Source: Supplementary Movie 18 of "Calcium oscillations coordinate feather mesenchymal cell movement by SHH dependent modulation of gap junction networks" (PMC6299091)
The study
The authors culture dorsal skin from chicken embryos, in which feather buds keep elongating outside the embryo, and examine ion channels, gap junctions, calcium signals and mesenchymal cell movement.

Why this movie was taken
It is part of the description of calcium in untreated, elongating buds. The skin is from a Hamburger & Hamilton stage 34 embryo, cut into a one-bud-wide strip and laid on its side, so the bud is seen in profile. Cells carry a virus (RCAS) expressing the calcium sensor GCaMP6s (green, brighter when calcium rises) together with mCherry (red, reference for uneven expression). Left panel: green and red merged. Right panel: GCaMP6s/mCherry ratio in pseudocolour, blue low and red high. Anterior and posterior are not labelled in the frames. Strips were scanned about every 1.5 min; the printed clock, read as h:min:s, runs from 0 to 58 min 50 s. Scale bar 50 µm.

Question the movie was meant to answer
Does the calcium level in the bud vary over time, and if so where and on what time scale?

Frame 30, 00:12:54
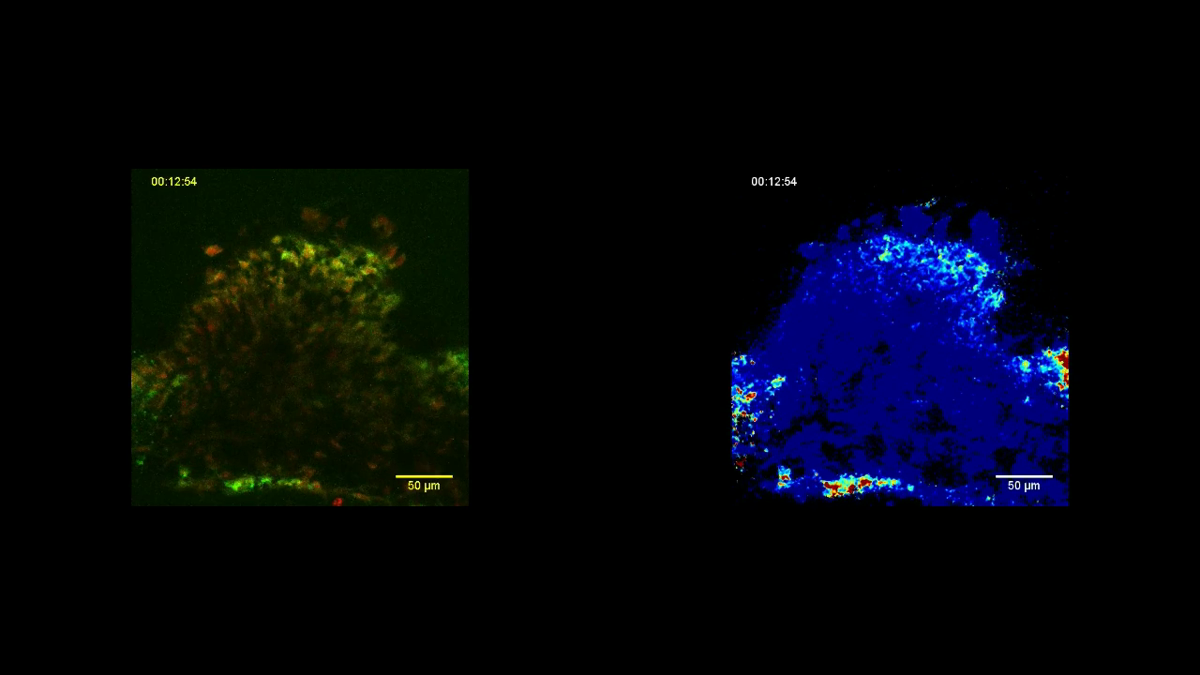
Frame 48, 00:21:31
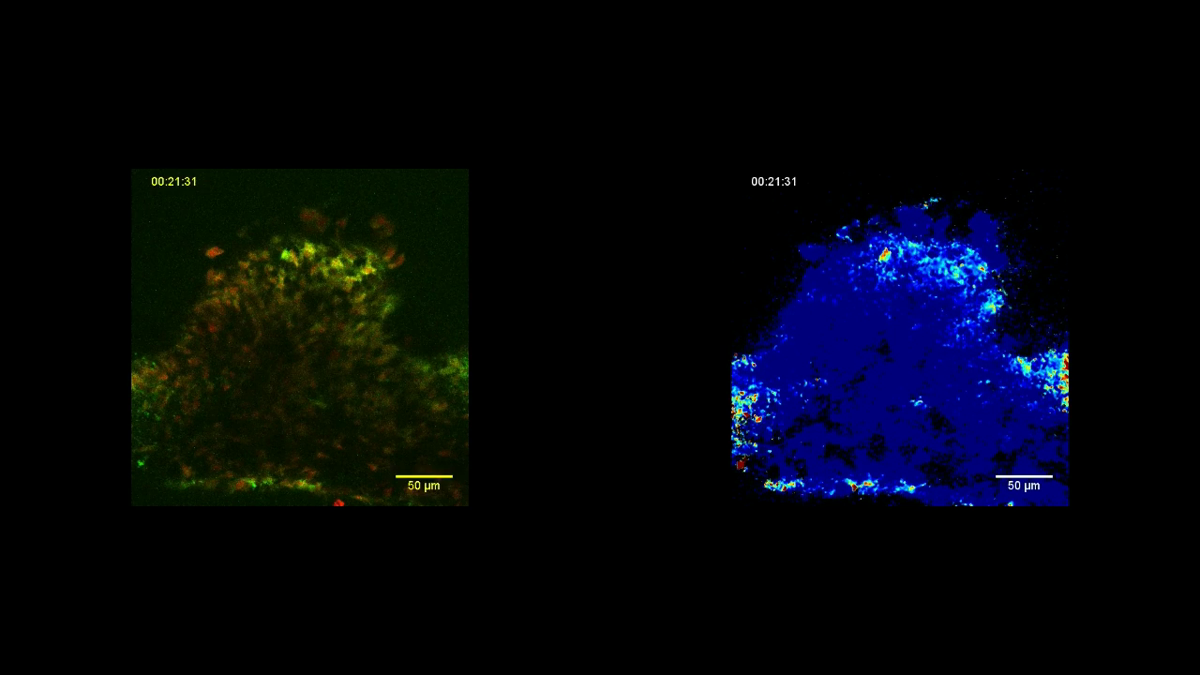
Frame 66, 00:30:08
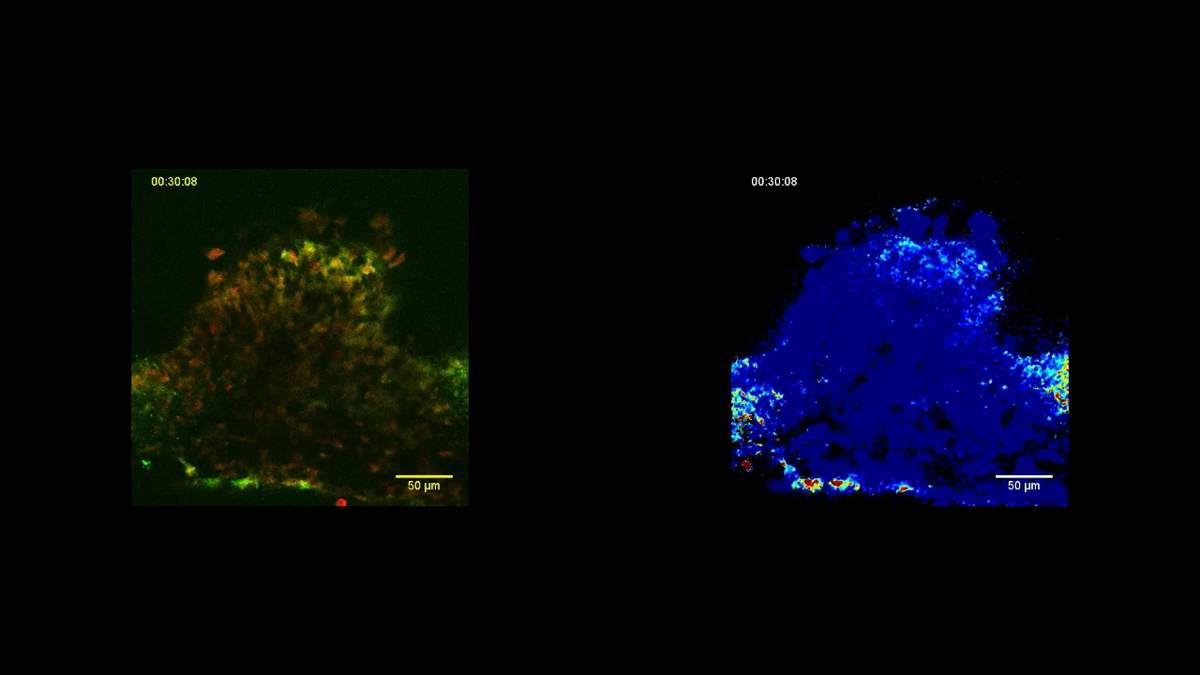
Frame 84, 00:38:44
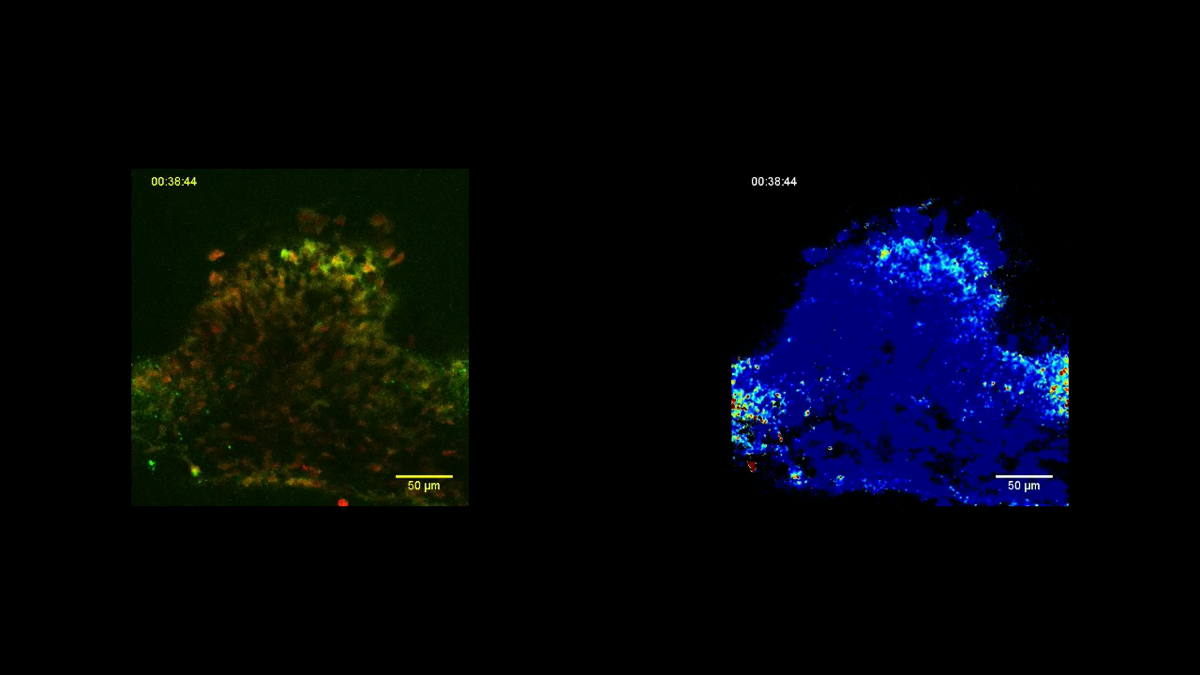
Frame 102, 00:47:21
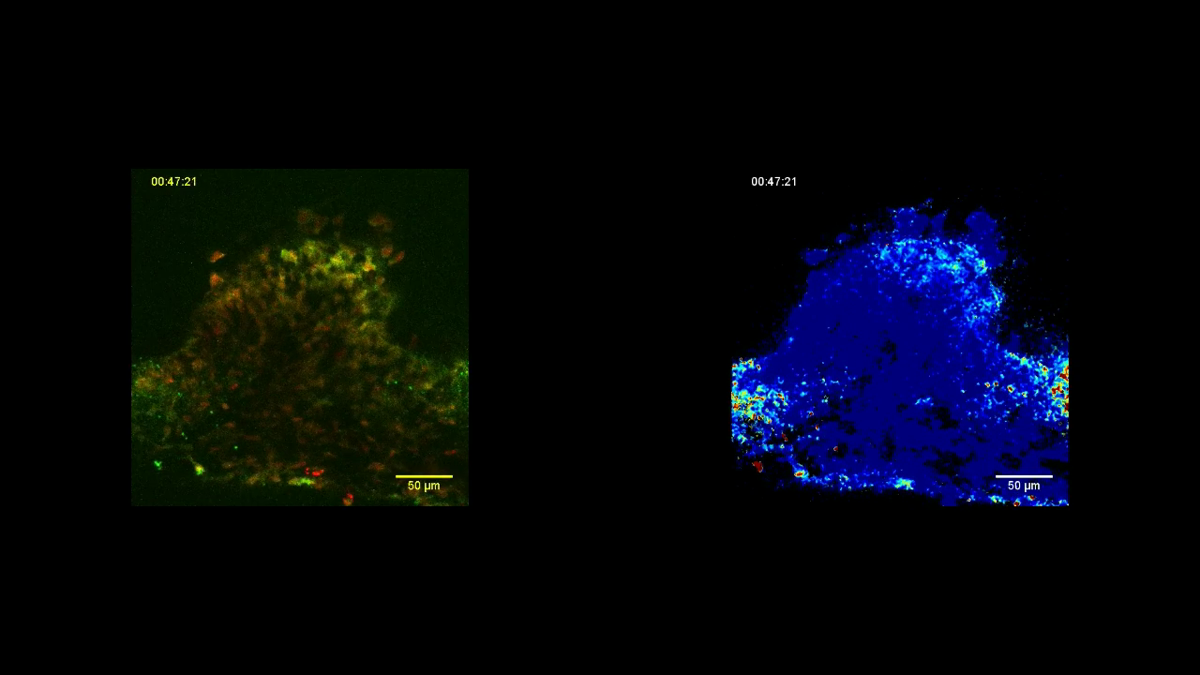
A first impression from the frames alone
The active zone has a stable border that well-labelled cells beyond it do not cross. Seen: from about 13 min the active band ends at nearly the same place on the opposite side through the plateau, decline and 54:31 surge. Cells with clear mCherry on the opposite shoulder stay at the bottom of the ratio display, so lack of virus does not explain the edge. Inference: the border may separate mesenchyme with different channel, store or connexin content, perhaps cells responding to a local epithelial signal such as Shh. From established knowledge, feather bud epithelium secretes Shh, but nothing here maps it. GCaMP6s rises somewhat on the opposite flank, so the display floor may sharpen a graded edge.

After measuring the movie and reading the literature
Calcium zone ends in a step, not a barrier
In one feather bud the strong-calcium tip kept the same edge for about 45 minutes, but cells beyond it were not silent: they rose and fell in step at a lower level, and the colour scale hid them.

The first reader saw the calcium-active zone at the bud tip end at a fixed line on the gentle flank, with labelled cells beyond it staying dark, and suggested two kinds of mesenchyme.

What could not be checked comes first: Supplementary Fig. 8d,f would not open, no marker or coupling can be read from this movie, and only one bud was available over this hour.

The line is stable. On a GCaMP6s/mCherry ratio rebuilt without the colour clipping, the steepest point stays at 104.7 ± 1.2 µm along the subsurface arc from 13 to 59 min, and at 103.8 ± 1.3 µm on a median profile. Labelling does not explain it: the contrast holds in 4 of 4 mCherry bins.

It is a real step, but partial. The ratio goes from about 0.6 to 0.95 over roughly 13 µm. Masking a bright cluster widens this to 23-52 µm, but that mask is biased; the median profile keeps the step and beats a cubic in 4 of 4 time blocks. In the shallowest third it does not. The display exaggerates it, because its floor lies at about 0.6.

It is not a line that activity fails to cross. All 8 tracked shoulder positions rise at least 1.5-fold and all 8 join the 54:31 surge, though 0 of 8 reach a ratio of 1.0. Both sides change in the same scan (correlation 0.87). Shared illumination is not the main cause: only 2 of 9 outer blobs rise as much and mCherry is flat at the surge, yet 6 of 9 outer blobs tick up at the surge, so a small common part remains.

The best account is a regional difference in calcium level with a stable step, on top of a shared rise and fall. One spatial shape times one time course explains 90% of temporal variance overall, but only 68% after 13 min; a simulated moving front gives 27%.

The paper already reports the posterior-distal zone, anterior-posterior synchrony and an SHH/WNT/Connexin-43 cause (Figs 7-9). It reports expansion at 1.7 µm/min, traced by hand on pseudocolour images. Over hours the edge does move: in Movie 21 it retreats to 128 µm and then advances to about 32 µm.

What is left as new is small: in this hour the edge held still, and fixed-threshold fronts during the rise can be produced without movement. Whether the step marks two cell types is open. Raw two-channel data from several buds, with Connexin-43 or SHH-response staining of the same bud, would decide.

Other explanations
1. Discrete boundary between two mesenchymal types differing in calcium level. For: step survives masking-free median fit, about 13 µm wide, fixed within about 1.3 µm, at matched mCherry. Against: shallow third no better than a cubic; both sides co-vary. Cannot be excluded; about 25% as a cell-type edge, about 5% as an uncoupled barrier. This overlaps the main account, which does not say what the step is.

2. Sharp edge purely from display and one bright cluster. For: masked fit widens to 23-52 µm. Against: median profile. About 15%.

3. Uneven expression or depth. For: authors report higher anterior mCherry. Against: 4 of 4 mCherry bins. About 10%.

4. Bleaching, laser or focus change. For: mCherry falls early, and deep core (22 of 26) and some outer positions also rise. Against: equal loss on both sides; mCherry flat at surge; 7 of 9 outer blobs rise less than 1.5-fold. May inflate the early rise; under 5% for the edge.

5. Shoulder includes epithelium. The boundary is unmarked in the movie; 8 of 8 shoulder positions respond while most outer blobs do not. About 10% as a contributor.

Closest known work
PMC6299091 (source; opened, passages read): same zone, anterior-posterior synchrony, SHH/WNT/Connexin-43 cause. Differs: reports expansion. Left as new: in this hour the edge is a fixed, partial step with responding cells on both sides.
PMC11161087 (opened): nearest other paper; connexins in feather patterning, citing dye injections with asymmetric spread and bud/interbud compartments. Not calcium within a bud.
PMC11458798 (abstract from search only): propagating calcium waves in gut mesenchyme needing CaV1.2 and gap junctions.

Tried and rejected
My first reading, that sharpness came largely from the display and one bright cluster, was withdrawn: the median profile keeps the step. Whole-arc logistic hit its bound. First Movie 21 trace included the panel frame, redone in a check. Polar band included outer blobs. Deep-core fold changes are unreliable because starting GCaMP6s is near zero. Supplementary Fig. 8 could not be opened.

